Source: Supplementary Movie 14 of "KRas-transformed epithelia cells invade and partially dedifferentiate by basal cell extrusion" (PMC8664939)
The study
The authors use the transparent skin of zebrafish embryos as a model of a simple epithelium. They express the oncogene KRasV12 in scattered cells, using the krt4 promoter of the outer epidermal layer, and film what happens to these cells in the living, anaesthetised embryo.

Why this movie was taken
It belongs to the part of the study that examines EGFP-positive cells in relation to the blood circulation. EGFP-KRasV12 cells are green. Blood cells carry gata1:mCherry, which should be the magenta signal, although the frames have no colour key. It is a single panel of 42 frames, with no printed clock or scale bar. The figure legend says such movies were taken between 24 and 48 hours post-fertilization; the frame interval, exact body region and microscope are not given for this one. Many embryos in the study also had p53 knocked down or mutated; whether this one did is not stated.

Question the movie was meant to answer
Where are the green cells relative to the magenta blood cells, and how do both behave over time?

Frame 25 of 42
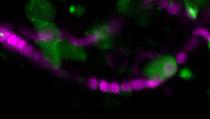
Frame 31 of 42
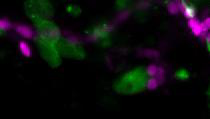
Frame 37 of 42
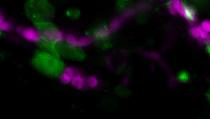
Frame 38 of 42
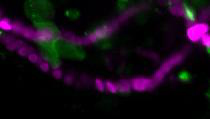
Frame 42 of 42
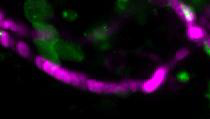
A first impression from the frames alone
A lodged transformed cell shifts from leaky obstruction to sealed moving plug to clearance. Seen: red cells pass beside the cell until frame 30. Between frames 30 and 31 nearly all red cells ahead are swept away while the cell moves less than its own length. In frames 31-32 the one red cell still ahead and the EGFP-positive cell advance by comparable small steps, nothing overtakes, and the cell is gone at frame 38 as the vessel refills. Inference: flow first leaked past the cell, then the lumen sealed and the cell moved like a piston with stick-slip against the wall. The background leads one to expect cells near blood, but not this sequence of flow states.

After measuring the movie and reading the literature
One transformed cell leaks, blocks, then leaves vessel
In one zebrafish embryo, a large cancer-gene-expressing cell that red blood cells had been passing on one side slips to the middle of the vessel, nearly stops red-cell traffic for seven frames while moving along with a few red cells trapped behind it, and then leaves as the vessel refills.

What cannot be tested comes first. This movie has no plasma tracer, vessel-wall label, depth information or clock, and it shows one cell and one event. Whether the plug was tight to plasma, and what moved it, are open.

What is seen: a large green KRasV12 cell creeps along a vessel bend for thirty frames while red cells keep appearing beyond it. It lies 3-8 px to one side of the contemporaneous red column in 28 of 28 measurable frames. Between frames 30 and 31 it moves about 20 px, less than its length. The vessel ahead drops from 99% to 13% occupied and the vessel behind nearly empties, although the feeder stays bright. In frames 31-37, 7 of 7, the cell is within 2.6 px of the cell-free vessel line. It then leaves, and frame 38 shows the vessel refilled.

Behind the plug about four or five red cells remain from frame 32 to 37. The rearmost travels 62 px from frame 33 to 37 while the plug travels 49. Ordinary flow would be expected to carry it further than that, so red-cell traffic was close to plug pace.

Several measurements go against a simple story. The vessel had already partly emptied in frames 11-13 and 15-17, and total red in frames 12, 13 and 17 was as low as during the block; only the seven-frame run is distinctive. Red cells still joined the trapped group between 31 and 32. Step by step, plug and rear red cell do not match. The red cell ahead moved 18 px while the plug moved 10. An upper vessel opened before the block and stayed open. The move to the middle coincided with leaving the bend, so position and place cannot be separated. A leaky filter, slow crawling or a fall in inflow therefore remain possible.

Of two related movies, 0 of 2 show the full sequence. Movie 12 shows a lodged cell that jumps about 118 px and lodges again, after creeping the opposite way; it has no blood label. Movie 13 could not be tested.

The paper states that circulating cells impede flow and prints frame 31 as a blocking cell; its model cartoon adds no flow data. The nearest outside work opened is on cancer cells creeping in microchannels and on restored perfusion around arrested tumour cells in zebrafish. What is left as new is the order of flow states for one cell: a new case of a known kind.

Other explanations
1. Moving red-cell filter that leaks plasma (about 35%). FOR: no plasma marker; the replacing fluid was almost free of red cells, so 'nothing overtakes' is a weak test; the rear red cell gained on the plug (62 against 49 px) and the red cell ahead outran it (18 against 10 px). AGAINST: red cells did not steadily pile up after frame 32.
2. Active crawling moves the cell, with the block secondary (about 20%, may coexist). FOR: 5-26 um per frame is compatible with migration if frames are minutes apart; in Movie 12 the cell crept about 10 px opposite to its later jump. AGAINST: smooth ellipse, no protrusions resolved, trapped red cells travel with it.
3. Inflow fell for another reason and the cell drifted (about 15%). FOR: six earlier frames with partial emptying, three of them with band red as low as in the block. AGAINST: those lasted at most three frames, the feeder and upper vessel stay filled, and refilling coincides with exit.
4. Cell outside the lumen (under 5%): it stays within 2.6 px of the cell-free vessel line in frames 31-37, with red cells packed at its rear; the authors draw it inside.
5. Imaging artefact (under 3%): no repeated frames (frame difference 6.4-14.7); feeder and static green stable.

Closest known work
PMC8664939 (source, opened): same movie, states that the cell blocks flow. Left as new: the order of flow states and the measurements here.
PMC9072532 (opened by passages) is the nearest outside paper for the motion: single cancer cells wedged in microchannels advance like droplets, then switch to nonlinear adhesion/migration at low pressure. Same: wedged cell, uneven advance. Different: in vitro, no red cells, no leak-to-block change.
PMC8222393 (opened by passages): injected tumour cells arrested in zebrafish embryo vessels; endothelium remodels and restores flow. Same: arrest and restored perfusion. Different: flow returns by enwrapping, not by the cell moving on.
PMC8754422, PMC8962364 (not opened, search text only): transient capillary stalls; different tissue and setting.
PMC8636484 (not opened, search text only): arrest at large-vessel bifurcations.
No search returned this exact sequence in an embryo vessel; searches matched titles and abstracts only.

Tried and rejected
A single clean switch at 30-31 was rejected: six earlier frames (11-13, 15-17) are partly empty, and band red in 12, 13 and 17 is as low as in the block. Collateral diversion caused by the block was rejected: the upper vessel opens earlier and stays open. The red cell ahead as proof of a piston was rejected: one step, 18 against 10 px. A fully fixed trapped packet was narrowed: it grew between frames 31 and 32. My first centring measure used a hand-drawn line; it was repeated against the contemporaneous red column and a cell-free line and held, but remains confounded with leaving the bend. The wider trailing red band is not proof of distension. Movie 12: vessel label along the path widens at release from 11-14 to 14-19 px, which suits a pressure drop, but the prior creep ran the other way, so it is not used as proof. Segmentation lost the cell at 36-37; static-green subtraction recovered it.

